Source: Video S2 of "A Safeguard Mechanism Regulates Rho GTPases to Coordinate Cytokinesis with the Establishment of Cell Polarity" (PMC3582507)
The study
The authors examine Gps1, a previously uncharacterised protein of the bud neck (the cell division site) in budding yeast, Saccharomyces cerevisiae. They delete its gene and ask what this does to cytokinesis, cell separation and two Rho GTPases, Rho1 and Cdc42.

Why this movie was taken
It shows a representative gps1Δ cell (GPS1 gene deleted); Video S1 is the wild-type counterpart. Three panels show the same field: left, phase contrast; middle, GFP-Rho1, reporting where Rho1 is; right, Myo1-3Cherry, a myosin II label for the actomyosin ring, used to follow ring contraction. The fluorescence panels are greyscale. GFP-Rho1 is expressed from the RHO1 promoter in cells that also carry untagged Rho1; the fusion is only partially functional. The file has 20 frames of 180 by 60 pixels. No clock or scale bar is visible in the frames supplied, and the frame interval is not given in the caption.

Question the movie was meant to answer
Where is GFP-Rho1 in a cell lacking Gps1, and how does its signal at the bud neck change over time relative to the Myo1 ring?

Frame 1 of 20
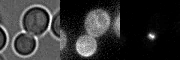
This budding yeast cell is late in its division cycle: a large bud is still joined to its mother by a narrow neck, and myosin II is already assembled there. Myo1 forms a short bar with two brighter ends across the neck, as expected for a ring seen nearly edge-on, so the ring is probably uncontracted or only beginning to close.

In wild-type yeast, the actomyosin ring constricts while chitin synthase II builds the primary septum behind it. Secondary septa follow, and daughter-side enzymes then digest the wall between the cells. Rho1, a membrane-anchored GTPase, promotes actin ring assembly through formins and later activates glucan synthase for secondary septum formation. Cdc42, the polarity GTPase, is normally kept inactive at the division site around this time. The experiment asks whether Rho1 can still gather and stay at the neck without Gps1, with Myo1 closure as the internal clock.

At this point GFP-Rho1 fills both cell bodies, more strongly in the bud and with a slightly brighter rim at the bud's far side, perhaps left from bud growth. It shows no clear enrichment at the neck. That alone is not a defect, because the ring has yet to close, and the partially functional fusion may under-report endogenous Rho1.

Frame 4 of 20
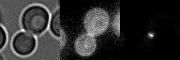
Rho1 is now gathering at the division site while the actomyosin ring contracts. Myo1 keeps its full two-ended bar in frame 2, loses about 15% of its signal by frame 3 and over 40% by frame 4, when it is a smaller, more compact spot, so contraction is well under way. In that same frame GFP-Rho1 first forms a patch at the neck, about 1.4 times as bright as the cell bodies. If it persists, Gps1 is not needed for Rho1's first arrival, leaving open whether Rho1 can stay.

In wild-type cells, Rho1 is first recruited in mitosis by its activators Tus1 and Rom2; later its basic tail holds it on the neck membrane, probably by binding the lipid PIP2 (PMC4038553). This movie cannot separate those routes.

Meanwhile the bud loses its brighter far rim and fades toward the mother's level. Rho1 is probably leaving the bud cortex as secretion and polarity turn toward the neck, though bleaching may contribute; the mother dims much less, so bleaching alone is a poor explanation.

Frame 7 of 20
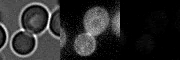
The actomyosin ring has finished closing, and Rho1 peaks at the division site just as Myo1 disappears. Myo1 is gone from the neck by frame 5. The ring is normally dismantled as it closes, which fits this abrupt loss.

GFP-Rho1 reaches its highest level so far in frame 5, nearly twice that of the cell bodies and filling the neck between mother and daughter, so Gps1 is not required for this first accumulation. The signal then weakens through frames 6 and 7 to a thinner, dimmer band, losing about a fifth of its brightness while both cell bodies change much less. Bleaching alone should dim everything alike, so Rho1 is probably leaving the neck membrane.

Secondary septum formation, which needs Rho1-activated glucan synthase, normally follows ring closure. Rho1 would therefore be thinning out just as that work begins, although some still remains, and only later frames can show whether it is lost.

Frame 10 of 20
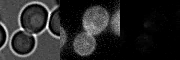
Rho1 is partly lost from the old division site and is now also gathering in the mother beside it, probably where she will bud next. By frame 8 the GFP-Rho1 neck band has lost more than half of its excess over the cell bodies, to about 1.4 times their level, and it stays at about 1.5 times in frames 9 and 10. Rho1 therefore arrived without Gps1 but did not stay strongly enriched after ring closure. In the wild-type counterpart (Video S1) the neck signal instead stays at about 2.5 to 2.8 times the cell bodies for many frames after Myo1 has gone, so the contrast between these two cells supports a role for Gps1 in holding Rho1 there.

From frame 9, GFP-Rho1 brightens on the mother's neck-facing side, and by frame 10 a faint Myo1 spot lies in the same region. Budding yeast builds a new myosin ring at the incipient bud site, often next to the last division site, so the pairing suggests repolarisation, probably led by Cdc42, which is not imaged. The Myo1 spot is clear in only one frame so far, and no bud is visible. Mother and daughter remain attached.

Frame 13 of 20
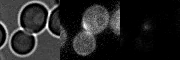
The mother is committing to a new bud site beside the old neck, and Rho1 now concentrates there at her cortex. The diffuse GFP-Rho1 brightening of frame 10 tightens through frames 11 and 12 into a sharp cortical crescent by frame 13. The faint Myo1 spot persists in every frame, brightens about threefold and coincides with the crescent, well away from where the old ring closed; this strengthens the case for a new myosin ring assembling rather than a remnant of the old one. In budding yeast, Cdc42 sets this site first; Rho1 is then delivered and activated to support wall synthesis for bud emergence. No bud is visible yet.

Rho1 is therefore still able to concentrate at the cortex without Gps1, so its fall at the neck is not a general failure of membrane targeting. Rho1 at the old neck has also begun to recover: while the cell bodies keep fading, the band climbs slowly to about twice their level by frame 13, matching its relative level at ring closure although it is dimmer in absolute terms. Slower loss than from the cytoplasm could contribute, but the band itself brightens, so some Rho1 is probably newly recruited. The daughter shows no comparable polarised patch elsewhere on her cortex, as expected from her usually longer G1.

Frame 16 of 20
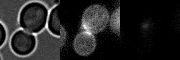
Rho1 keeps building up at the old division site while the mother starts to push out beside it. The GFP-Rho1 neck band, already recovering in frame 13, strengthens through frames 14 and 15, and by frame 16 it rivals the mother's cortical crescent at nearly three times the level of the cell bodies, relatively more than at ring closure. The earlier loss from the neck was therefore partial and temporary: Gps1 may be needed to hold Rho1 there just after ring closure, but not for this later recruitment.

No Myo1 ring reappears at the neck, so this is not a second round of contraction. Rho1 may be arriving with secretion for wall repair or cell separation, or the daughter may be polarising toward her birth site; the resolution cannot assign the band to either cell. Misplaced Cdc42 activity is also possible, but Cdc42 is not imaged.

At the new site a dim GFP-Rho1 signal spreads outward past the mother's outline from frame 14 and grows in each frame, while the crescent itself gets no brighter, so blur from the crescent is a poor explanation. This is probably the first sign of a bud. Phase contrast shows no definite bud, the Myo1 spot persists at the crescent without clearly brightening, and the cells remain attached.

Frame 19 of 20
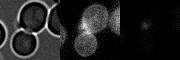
The mother's new bud is becoming visible beside the old division site. Her bright phase-contrast edge is broken beside the neck and a faint bulge shows from frame 17, clearer in 18 and 19, while the dim GFP-Rho1 signal outside her former outline, present since frame 14, keeps growing to frame 18 and then holds. Rho1 normally rides with secretion into an emerging bud and activates glucan synthase as its wall expands. The Myo1 spot stays at the base of this patch, as expected for a ring at a new bud neck; its brightness only flickers.

Rho1 also remains at the old neck, well above both cell bodies, but the rise I described through frame 16 does not continue. In frame 17 the band curves along the daughter's neck-facing edge, hinting that some of it is hers, and by frame 19 it is more diffuse. Without Gps1, Rho1 is thus still at the old site as budding starts. The cells have not separated, and no Myo1 ring returns between them.

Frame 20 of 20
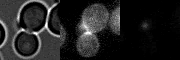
The daughter has swung against her mother, who stays put, by about a tenth of the daughter's diameter in one step, after a slight drift in the preceding frames; their junction is probably becoming more flexible. Partial digestion of the septum would allow this, and the new bud may also be pushing her aside; a slip on the slide is possible. The two cells still touch, so separation is not shown. The daughter stays dark in phase contrast and keeps her GFP-Rho1, so she shows no sign of the lysis that befalls the daughter in another gps1Δ cell (Video S3).

GFP-Rho1 is again a compact, bright band at the old neck, capping the daughter's mother-facing side, so the spreading I noted in frame 19 was a brief fluctuation. The band has no Myo1 partner, and its position favours at least some Rho1 in the daughter; in the wild-type counterpart (Video S1) a late Rho1 band also lines the daughter's edge, so such a band is not peculiar to the mutant.

Beside it, a dim GFP-Rho1-filled lobe protrudes past the mother's outline, supporting bud emergence. The brightest Rho1 there lies along its base, at the persistent Myo1 spot.

Without Gps1, then, Rho1 reached the neck, partly faded after ring closure and later built up again. Set against the sustained wild-type signal, this suggests a defect in retention rather than arrival, though more cells are needed to establish it.

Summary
Dividing yeast cells close an actomyosin ring, build a septum and then digest the wall between mother and daughter. Rho1 supports ring assembly and later wall synthesis. Times are frame numbers because the interval is unknown.

In this gps1Δ cell, Myo1 spans the neck in frames 1–2, shrinks in frames 3–4 and is gone by frame 5. GFP-Rho1 first stands out at the neck in frame 4, reaches nearly twice the level of the cell bodies in frame 5, and falls to about 1.4 times by frame 8 without disappearing.

The mother then repolarises beside the old neck. Rho1 brightens there from frame 9, a faint Myo1 spot joins it in frame 10, and a sharp crescent forms by frame 13. Rho1 also builds up again at the old neck from about frame 11, rivalling the crescent by frame 16 and forming a bright band in frame 20, without a Myo1 ring. A bud probably begins to emerge in frames 14–16, when dim Rho1 signal spreads past the mother's outline, and shows in phase contrast from frame 17. The daughter swings in frame 20, but the cells still touch and she shows no sign of lysis.

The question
Without Gps1, GFP-Rho1 reaches the neck as the Myo1 ring closes (frames 4–5), then partly fades once Myo1 is gone (frames 6–8). It later concentrates at the mother's new bud site (frames 9–20) and again at the old neck (rising in frames 11–16, bright in frame 20).

The movie answers the descriptive question clearly for this cell, although closure spans too few frames for fine timing. The wild-type counterpart (Video S1) supplies the comparison: Rho1 arrives there as the ring closes too, but stays at about 2.5 to 2.8 times the cell bodies long after Myo1 has gone, until it lines the daughter's edge. Early partial loss in the mutant therefore fits a retention defect. One cell of each kind, uncertain display scaling and a partially functional reporter still limit that conclusion. The later build-up means Rho1 can still be recruited to the neck.

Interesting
1. Rho1 builds up again at the old neck without Myo1 (frames 11–20). It could serve wall repair or daughter polarisation; the wild-type daughter also carries a late Rho1 band. The return is clear; its cause and the cell it belongs to are not. Imaging a Cdc42-GTP sensor, glucan synthase and a membrane marker at higher resolution would help, as would asking whether blocking Tus1 or PIP2 binding prevents it.

2. The mother buds beside, not within, the old neck. This does not show that exclusion of Cdc42 from the old site survives without Gps1: in another gps1Δ cell (Video S5), GFP-Cdc42 gathers at the neck after ring closure and new Myo1 appears at or very near where the old ring closed. The position in this cell is fairly certain, the inference weak. Scoring bud sites in many gps1Δ cells with a Cdc42-GTP sensor would test how often each happens.

3. Rho1 in the emerging bud is brightest along its base, at the Myo1 spot, rather than at the tip (frame 20), whereas in the wild-type movie Rho1 brightly fills the small new bud. It might reflect delayed redistribution, or simply blur, focus or an earlier bud stage. Confidence is low. Longer, three-dimensional imaging alongside wild type, with a septin marker for the new neck, could decide.

